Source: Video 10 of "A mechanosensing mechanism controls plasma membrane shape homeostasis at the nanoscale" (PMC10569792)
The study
The authors grow fibroblasts on a fibronectin-coated elastic PDMS sheet, stretch the sheet equally in all directions by 5%, release it (which compresses the cells), and test how the plasma membrane and proteins linked to it respond.

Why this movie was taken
It belongs to a set comparing full-length and mutant forms of IRSp53, a protein whose I-BAR domain binds curved membrane and active Rac. The cell is a mouse embryonic fibroblast lacking its own IRSp53 but with untagged IRSp53 put back; it also overexpresses the isolated I-BAR domain tagged with EGFP. Rows, top to bottom: mCh-memb (mCherry plasma membrane marker, grey), IBAR-dom-GFP (grey), merge (membrane magenta, I-BAR green). Left: whole cell, scale bar 20 µm; right: magnification of the red box. Live epifluorescence, an image every 3 s; 3 min stretched, then 3 min after release. The printed label gives the phase (Relaxed at the start, Release at the end); the clock runs 00:00 to 09:00 min.

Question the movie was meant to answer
How do the membrane and I-BAR domain signals look before, during and after stretch, and do they change in the same places and at the same times?

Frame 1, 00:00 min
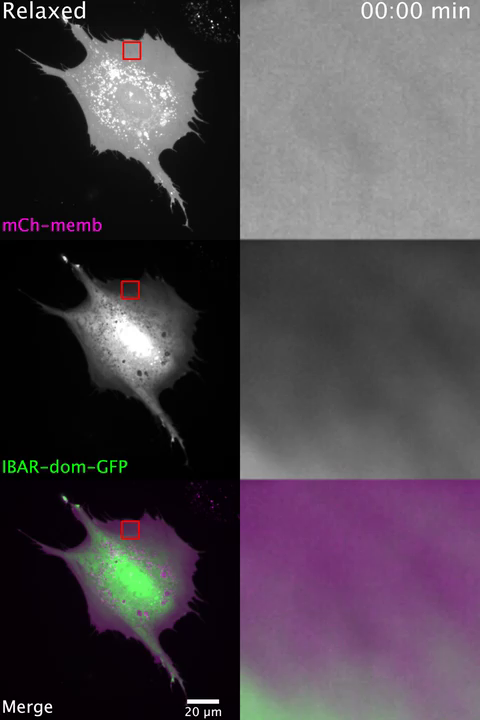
This fibroblast lies spread and under tension on its fibronectin-coated sheet, with concave edges drawn between anchored corners and several long, thin processes. Its plasma membrane is nearly inextensible, so a 5% stretch must be met by drawing on membrane reserves such as folds or internal vesicles, and release should then leave surplus area over a smaller footprint. In earlier work on fibroblasts, that surplus buckled into small membrane structures that cells actively flattened within minutes. An I-BAR domain binds membrane bulging outward from the cytoplasm, as well as active Rac. The isolated domain lacks the SH3 region through which full-length IRSp53 recruits actin regulators, so it may report curvature without driving the repair, or even compete with the untagged IRSp53 put back in this cell.

At rest, the thin lamella has no discrete folds: mCh-memb is nearly uniform in the magnified region, while bright puncta around the nucleus are probably endosomes and Golgi-derived membrane. The I-BAR domain appears largely as a cytosolic pool, brightest over the thick cell centre (epifluorescence sums through depth), excluded from rounded, probably vesicular compartments, and fading smoothly across the lamella. It is also bright at the tip of one process, where curved membrane might hold it.

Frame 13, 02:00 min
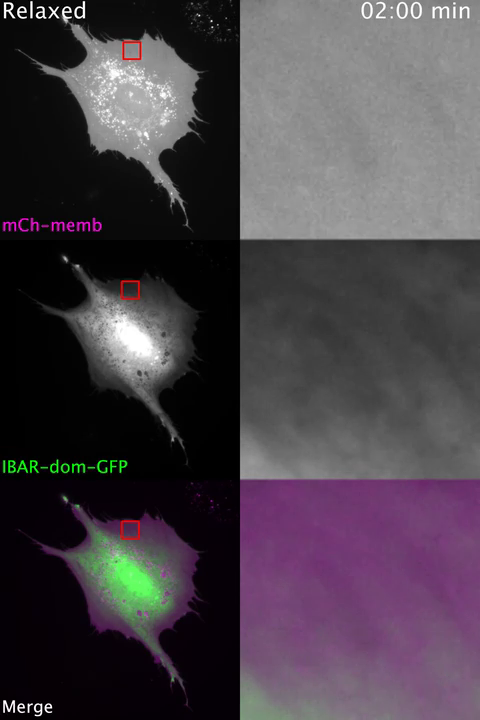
The unstretched fibroblast holds a mechanical steady state: its concave edges, anchored corners and thin processes keep their shape over two minutes, suggesting that contractile pull and adhesion remain balanced. The lamellar membrane gains no discrete folds, and mCh-memb stays almost uniform in the magnified region. Any membrane reserves there are therefore too small to resolve, and this is the baseline against which stretch and release can be judged.

The I-BAR domain keeps its cytosolic gradient and its bright spot at the process tip, so that local pool persists, though the movie cannot tell curvature binding from local thickness. Within the lamella, its haze becomes slightly more mottled and streaked by 01:00 and remains so. No matching membrane structures appear, so this is probably uneven cytoplasm, perhaps thinned or excluded along actin bundles, made clearer by a small focus shift, rather than recruitment to curved membrane.

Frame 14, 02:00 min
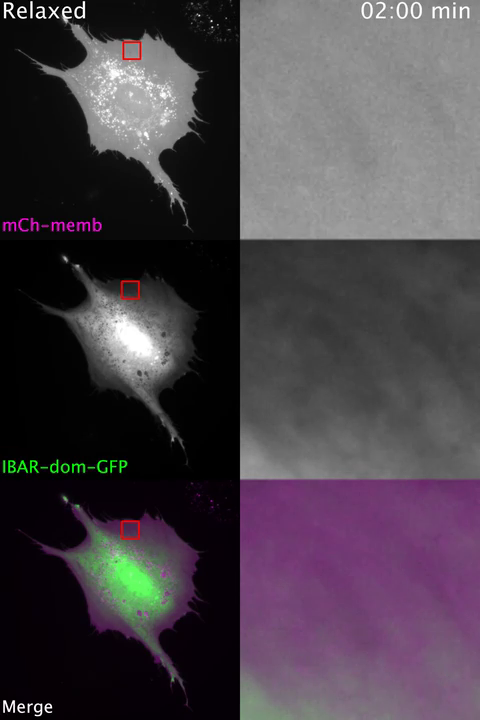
The fibroblast is still in its resting state and shows no new event: the clock still reads 02:00, so this is effectively the same moment and cannot count as further evidence of stability. The lamellar membrane remains smooth in mCh-memb, with no folds or puncta. The I-BAR domain keeps its diffuse gradient toward the thick cell centre, and its faint lamellar streaks still have no clear membrane structure beneath them.

The last unstretched view therefore shows no resolvable curved membrane in the lamella for the I-BAR domain to gather on. Any discrete membrane structure or I-BAR spot that appears there later can be compared with this state, although features below the resolution of epifluorescence may already exist.

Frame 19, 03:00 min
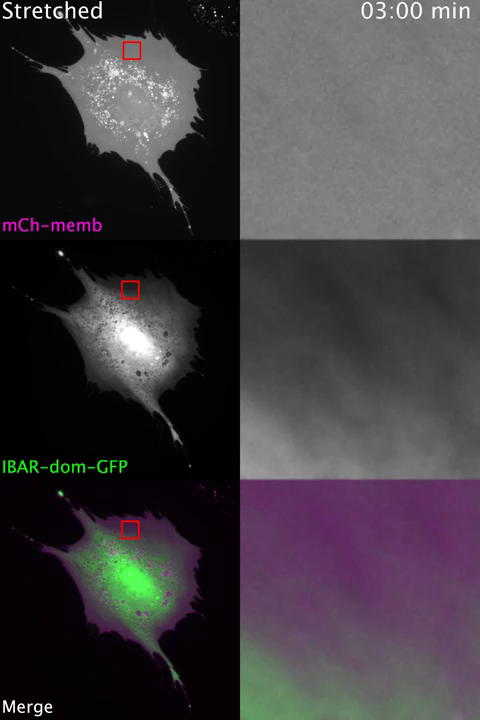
The fibroblast is now stretched, and its adhesions carry it outward with the sheet: the tips of its long processes lie farther from the cell centre, while the overall outline is kept. Displacement in several directions at once fits passive strain through fibronectin anchorage rather than protrusion. With the clock at 03:00, the cell is probably only at the start of its 3 min under stretch.

The plasma membrane accommodates this without visible tearing or folds. Lamellar mCh-memb stays smooth but becomes dimmer, as expected if sub-resolution folds are pulled flat and membrane is spread over about 10% more area, although bleaching or refocusing could also contribute.

The I-BAR domain forms no new lamellar spots. Its brighter haze reaches farther into the magnified region, probably because the thick cell body shifted relative to the box or focus changed. Its pool at the process tip persists, and one trailing process shows a brighter swelling, which local cytoplasmic volume could explain.

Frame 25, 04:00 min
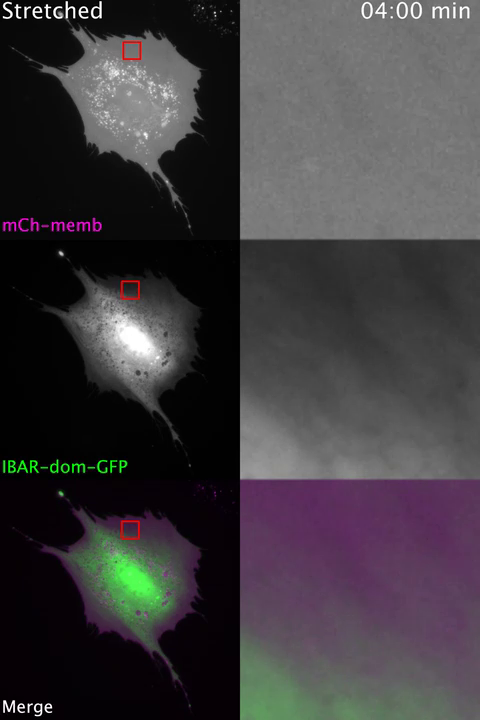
The stretched fibroblast holds its new, larger footprint for this minute: its processes and lamellar corners stay where the sheet carried them, so adhesions have not visibly slipped and the edge has not advanced or retracted. The plasma membrane had already met the area demand when the first stretched view was taken. Lamellar mCh-memb remains almost smooth and only slightly dimmer; continued dimming at constant cell area points to bleaching or focus more than to further membrane spreading.

The I-BAR domain still does not gather into lamellar spots. Its haze and dark streaks soften and shift slightly without matching membrane structures, as expected for moving cytoplasm or small focus changes. In the trailing process, the bright I-BAR swelling has faded while the process itself remains, so cytoplasm probably drained or redistributed along it, supporting a volume effect over stable curvature binding. The pool at the opposite process tip persists. Sustained tension thus produces no resolvable I-BAR recruitment in the lamella.

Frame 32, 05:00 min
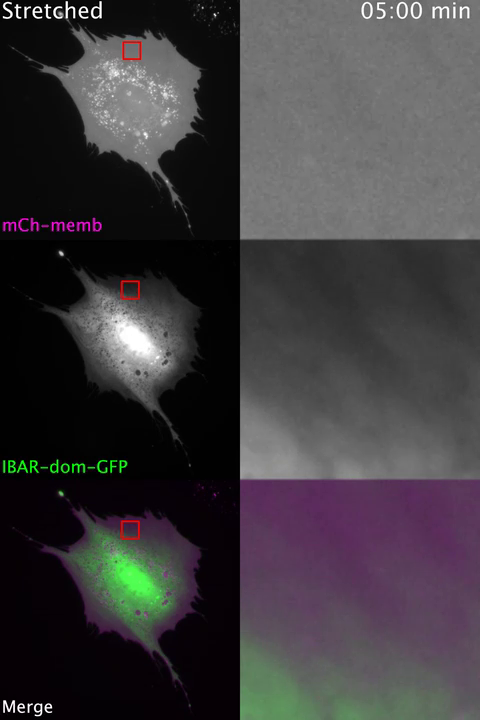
The stretched fibroblast stays at mechanical steady state. Its processes and lamellar corners hold the positions the sheet imposed, so adhesions still carry the load without visible slipping, and the edge neither spreads nor retracts. The plasma membrane has probably finished adjusting to the larger area. Lamellar mCh-memb remains smooth, and one very faint, diffuse patch present at 04:00 has nearly faded. With no sharp outline and no matching I-BAR signal, it was more likely a passing vesicle or slight focus difference than a membrane fold.

The I-BAR domain still forms no lamellar spots. Its oblique dark streaks shift and become slightly clearer while the membrane above them stays even, which again fits cytoplasm rearranging around probable actin bundles. The pool at the process tip persists. Two minutes or so of sustained stretch therefore produces no resolvable I-BAR recruitment in the lamella, giving a flat, stretched baseline for the coming release.

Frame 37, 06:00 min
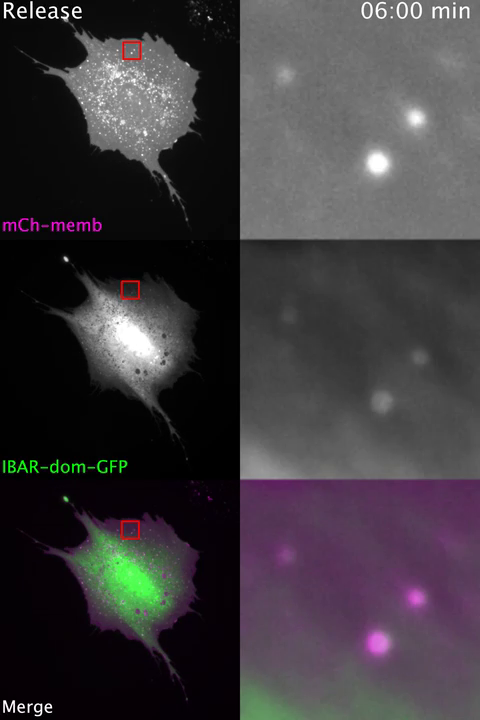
The fibroblast has been released and now carries surplus plasma membrane, which it stores in discrete local structures. Its process tips have moved back toward the cell centre with the shrinking sheet, so its adhesions still hold. mCh-memb puncta have appeared across the previously smooth lamella, three of them distinct in the magnified region. Membrane attached to the underlying cortex probably cannot slide freely, so compression buckles it locally.

The I-BAR domain is enriched at the same three sites, more weakly and roughly in proportion to the membrane signal; the small, uniform offset is probably channel misalignment. Inward pits would exclude cytosol, so this enrichment fits outward bulges. It could reflect curvature or Rac binding, but also cytoplasm filling each bulge. Both signals are present by 06:00, probably soon after release, but the one-minute gap hides which came first. The I-BAR pool at the process tip persists and moves with it.

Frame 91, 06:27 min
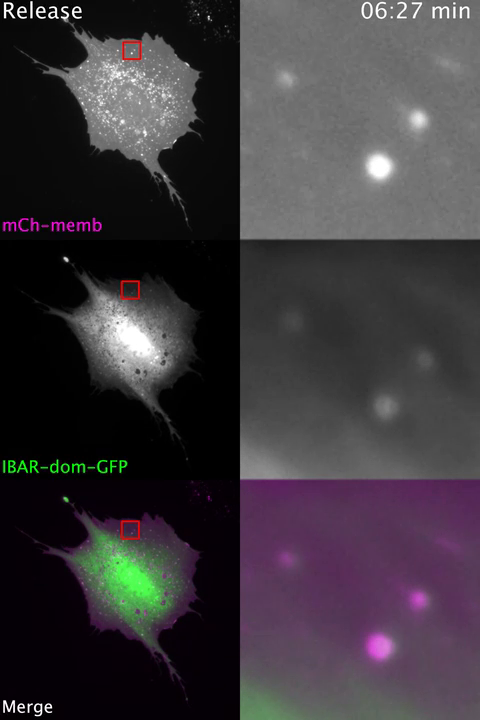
The surplus membrane stays packed in the same structures for the first 27 s of this release view, so the fibroblast has stored it faster than it can reabsorb it. All three mCh-memb puncta in the magnified region persist. The largest stays near saturation and broadens a little, while the middle one dims by roughly a tenth. The unchanged outline shows that adhesions are holding the new footprint. Fainter membrane mottling between 06:03 and 06:15 coincides with a drop in sharpness across the whole cell, so a brief focus change explains it better than shallow buckles flattening. A faint elongated streak near the edge of the region becomes slightly easier to see.

The I-BAR domain builds up modestly at structures that already exist. Its summed signal at the largest site rises by about a quarter as the spot broadens. The left site gains by 06:15 and keeps part of that gain, and the middle site holds steady while its membrane dims. I-BAR thus gains slightly on membrane, as expected if more of the domain binds or if more cytoplasm fills each bulge. The gain is small, and focus could account for part of it.

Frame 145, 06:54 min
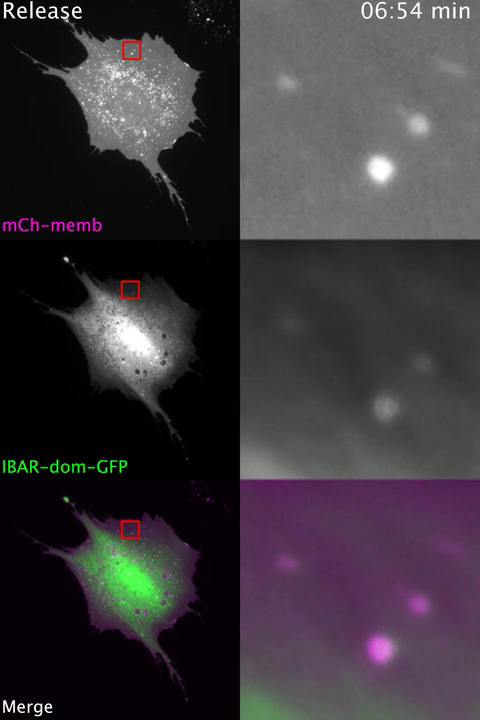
The fibroblast is reabsorbing its smaller membrane stores while the largest holds. In mCh-memb, the middle punctum loses about 30% of its peak over these 27 s and the faint tail on one side becomes clearer, while the left one weakens more slowly and looks elongated. The largest stays bright. The tail could be a short ridge or tubule through which the bulge flattens into the surrounding membrane, or a fold that was always there and shows as the round part fades. Bleaching takes only a few per cent and would dim all three alike, although saturation could hide some loss in the largest.

The I-BAR domain falls at the middle site by about a fifth, no faster than membrane, and declines slightly at the left one, where it is faint but still present. At the largest site its summed signal rises by a further 15% or so, reaching its highest level around 06:45 while membrane there is flat. The domain therefore leaves with the structures that are shrinking and keeps gathering, modestly, in the one that is not. More bound domain or more enclosed cytoplasm would both do this. The unchanged cell outline indicates that recovery is local, without spreading at the edge.

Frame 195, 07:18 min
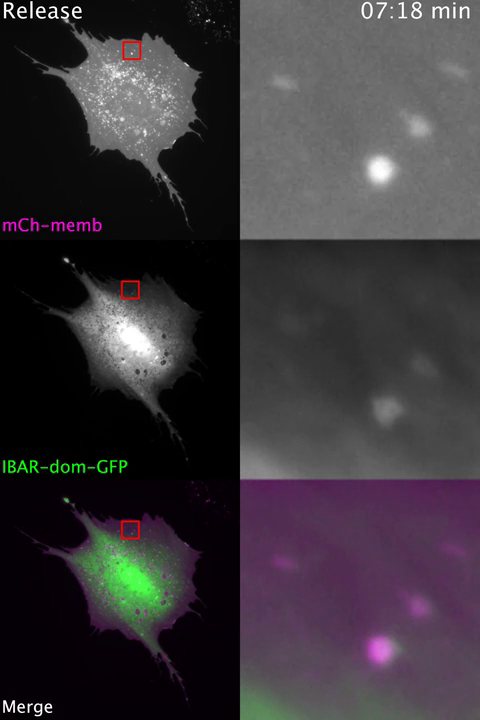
The fibroblast continues to resorb its smaller membrane stores slowly, and no new ones form in the magnified region. In mCh-memb, the round part of the middle punctum dims by about a quarter while its tail remains, leaving a more elongated structure. The left punctum is now a short streak, and the one near the region's edge changes little. These remnants lie in roughly similar directions, so the bulges may be flattening along underlying actin bundles, though that link is a guess. The largest punctum barely changes, consistent with more stored membrane taking longer to clear, but its near-saturated signal could conceal early loss.

The I-BAR domain differs between sites. At the middle one it becomes an elongated smear but keeps nearly all its summed signal, so here it outlasts membrane slightly. At the left one it falls by about a third, to a faint patch. At the largest it spreads into a less regular patch from 07:12, when focus shifts: its peak drops, but the total hardly changes. The domain has therefore stopped gaining there without leaving, which still fits either weak curvature binding or enclosed cytoplasm.

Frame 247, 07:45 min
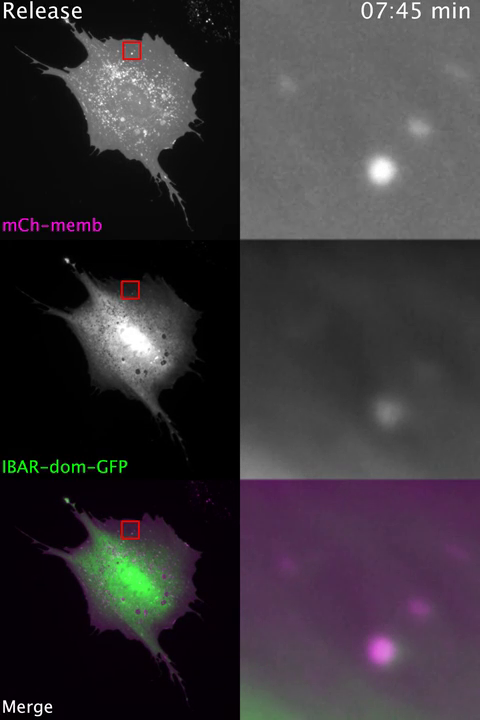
The fibroblast keeps clearing its small membrane stores, but slowly. In mCh-memb, the tail of the middle punctum fades and leaves a more compact spot whose peak falls by only about a tenth, while the left streak shrinks to a faint dot. This makes lasting ridges unlikely: the tails are probably shallow folds that flatten back into the surrounding membrane, leaving a more curved core. The largest punctum hardly changes, so resorption still appears size-dependent, within the limits of its near-saturated signal.

The I-BAR domain holds at the middle site until about 07:39 and then loses nearly half its contrast within 6 s, leaving a faint haze. The cytoplasmic streaks soften at the same time, so this drop is at least partly focus, and the domain had faded no faster than membrane before it. It is very faint at the left site. At the largest site it looks smoother, but its summed signal is unchanged, so that bulge still holds its full complement of the domain 1 min 45 s after release was first seen. Process tips and the main outline stay put.

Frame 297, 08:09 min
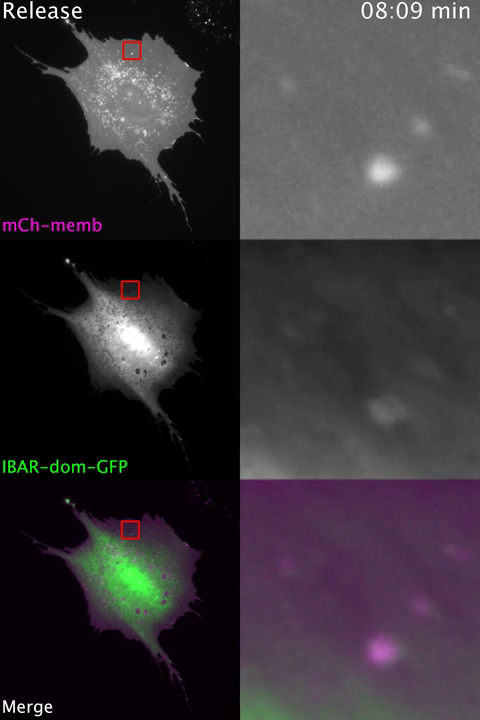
The fibroblast's surplus membrane stays stored at the same sites while the I-BAR domain begins to leave the largest one. Between 07:51 and 07:57 the largest mCh-memb punctum abruptly dims by about a quarter, but membrane structures across the whole cell blur together and the I-BAR domain's cytoplasmic streaks sharpen, so this step is mostly focus rather than resorption. Afterwards the punctum holds nearly steady, slightly elongated, and the middle membrane structure weakens a little.

The I-BAR domain now outlines the largest bulge as a broader, lobed patch, which suggests an irregular fold, although defocus can also produce such a shape. From 07:57 to 08:09 its summed signal there falls by about a quarter, whereas membrane falls by less than a tenth at nearly constant focus. I-BAR signal is clearer again at the middle and left sites, which supports focus as the cause of its sudden drop there just before 07:45.

A weak I-BAR dot emerges beside the membrane streak near the region's edge and is clear by 08:06 to 08:09. It could be late local binding to curved membrane or active Rac, but the match is imperfect and the signal faint. The cell outline is unchanged.

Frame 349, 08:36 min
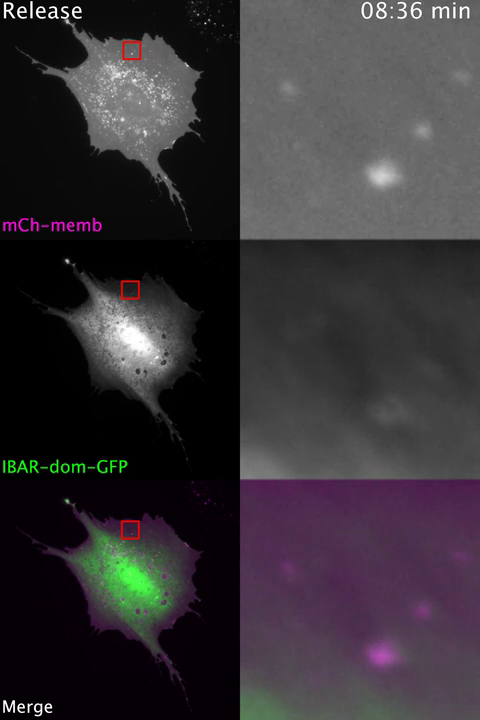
The fibroblast still keeps most of its surplus membrane in the largest structure, but the I-BAR domain is leaving it. Over these 27 s the lobed I-BAR patch loses about half its summed signal and becomes a faint smear, while mCh-memb at the same site falls by only about an eighth. The smaller membrane spots persist and look a little more compact. The I-BAR streaks soften slightly, but whole-cell focus changes little and blur alone would spread the signal rather than remove it, so most of this loss is probably real.

The I-BAR signal therefore falls ahead of membrane at the site where it was strongest. The bulge may be emptying its cytoplasm as its membrane folds together, or bound I-BAR may be detaching as curvature or active Rac declines. The weak I-BAR dot near the region's edge is barely visible by 08:18 and then lost, while the membrane spot there remains, so it was not the start of sustained recruitment. The cell outline holds.

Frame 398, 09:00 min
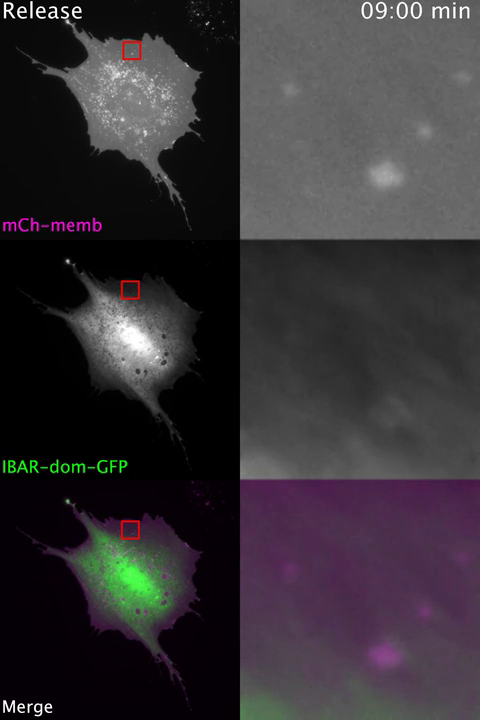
The fibroblast ends the movie with its surplus membrane only partly resorbed, three minutes after release. The largest mCh-memb structure dims gradually until 08:51 and then drops more sharply at 08:54, when the whole cell blurs, so the first part is probably membrane flowing back into the surrounding surface and the last step mostly focus. The smaller spots weaken slightly but remain at their original sites. Across the rest of the lamella, about three quarters of 23 structures followed from release now have less than half their starting contrast, so clearance is general but incomplete. The main outline shows no edge spreading to take up the excess.

The I-BAR domain's smear at the largest site keeps fading until about 08:51; its texture then sharpens with the cytoplasmic streaks, but little signal comes back. At similar focus, I-BAR there has fallen by about 70% since 07:57 and membrane by about 45%, so its departure ahead of membrane is real at this site, though not complete.

Overall, the I-BAR domain marks the main release-induced structures, gains modestly at the largest in the first 45 s, and is lost there before the membrane clears. This fits outward bulges that hold cytoplasm or weakly bind the domain, but cannot separate the two. Whether the isolated domain slows recovery needs comparison with other cells.

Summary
This fibroblast's membrane must follow a substrate that changes area. At rest (00:00–02:00), adhesions and contractile tension hold its shape, and the lamellar membrane is smooth. By 03:00 stretch has expanded the cell by about 4% in length and carried the process tips outward. The membrane stays smooth but dimmer, probably because sub-resolution reserves have been drawn on and membrane spread, though bleaching or focus may contribute. This state holds through 05:00.

By 06:00 release has returned the footprint to within about 1% of its resting size. Surplus membrane is stored in puncta across the lamella, about 1 µm wide in the magnified region, and in a few bright bands at the cell edge, probably because attachment to the cortex makes it buckle locally. Similar reservoirs in stretched fibroblasts form passively and are resorbed by an actin- and ATP-dependent process (PMC4490354). The I-BAR domain, otherwise a largely cytosolic pool, is enriched at the same lamellar sites, as expected for outward bulges that contain cytoplasm or bind the domain. The smaller structures fade slowly, while the largest stays bright until about 07:50 and remains, dimmer, at 09:00. The cell edge does not spread, so recovery is local and incomplete. The active machinery is not visible here.

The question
The movie answers partly. Before and during stretch (00:00–05:00), neither signal forms discrete lamellar spots in the magnified region. After release, both mark the same three main sites, so location is clear, though a fainter membrane streak lacks a consistent I-BAR partner. Both appear between the 05:00 and 06:00 views, so I cannot say which came first. Their later timing differs by site. At the largest, I-BAR gains modestly until about 06:45, holds until about 07:45, and then falls faster than membrane. At the middle site the two fall roughly together until about 07:40. At the left site I-BAR falls somewhat faster from about 07:00. Weak I-BAR contrast and focus steps near 07:12, 07:54 and 08:54 limit finer timing. The movie cannot separate binding from enclosed cytoplasm or show whether the domain slows recovery.

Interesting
1. The I-BAR domain leaves the largest bulge before the membrane does: between 07:57 and 08:54, at similar focus, it falls by about 70% and membrane by about 45%. The bulge may lose cytoplasm or bound protein before its membrane flattens. Confidence is moderate for the order at this site, low as a general rule. A soluble fluorescent protein and a membrane-binding-deficient I-BAR mutant, imaged with autofocus or in z-stacks, would separate the causes. In a companion movie whose printed label names an I-BAR mutant (4KE), GFP also appears at several release structures, so enrichment alone need not mean normal I-BAR binding.

2. Smaller membrane structures fade before the largest, suggesting that clearance time depends on stored area. Clearance also looks slow: in the companion cell expressing full-length IRSp53, the followed structures had largely disappeared within about a minute to a minute and a half, whereas here remnants last three minutes. Confidence is low to moderate, with one cell of each, few sites and near-saturation of the largest. Unsaturated tracking of many bulges in many cells, with and without Rac or actin inhibition, would test it.

3. A bright I-BAR pool persists at one process tip through stretch and release, losing about a quarter of its signal after release, about half of which bleaching could explain. It could mark stable curvature or active Rac, or simply a thick tip. Its persistence is clear, its cause uncertain. An I-BAR-to-cytosol ratio, photobleaching recovery and a Rac activity sensor would distinguish these.

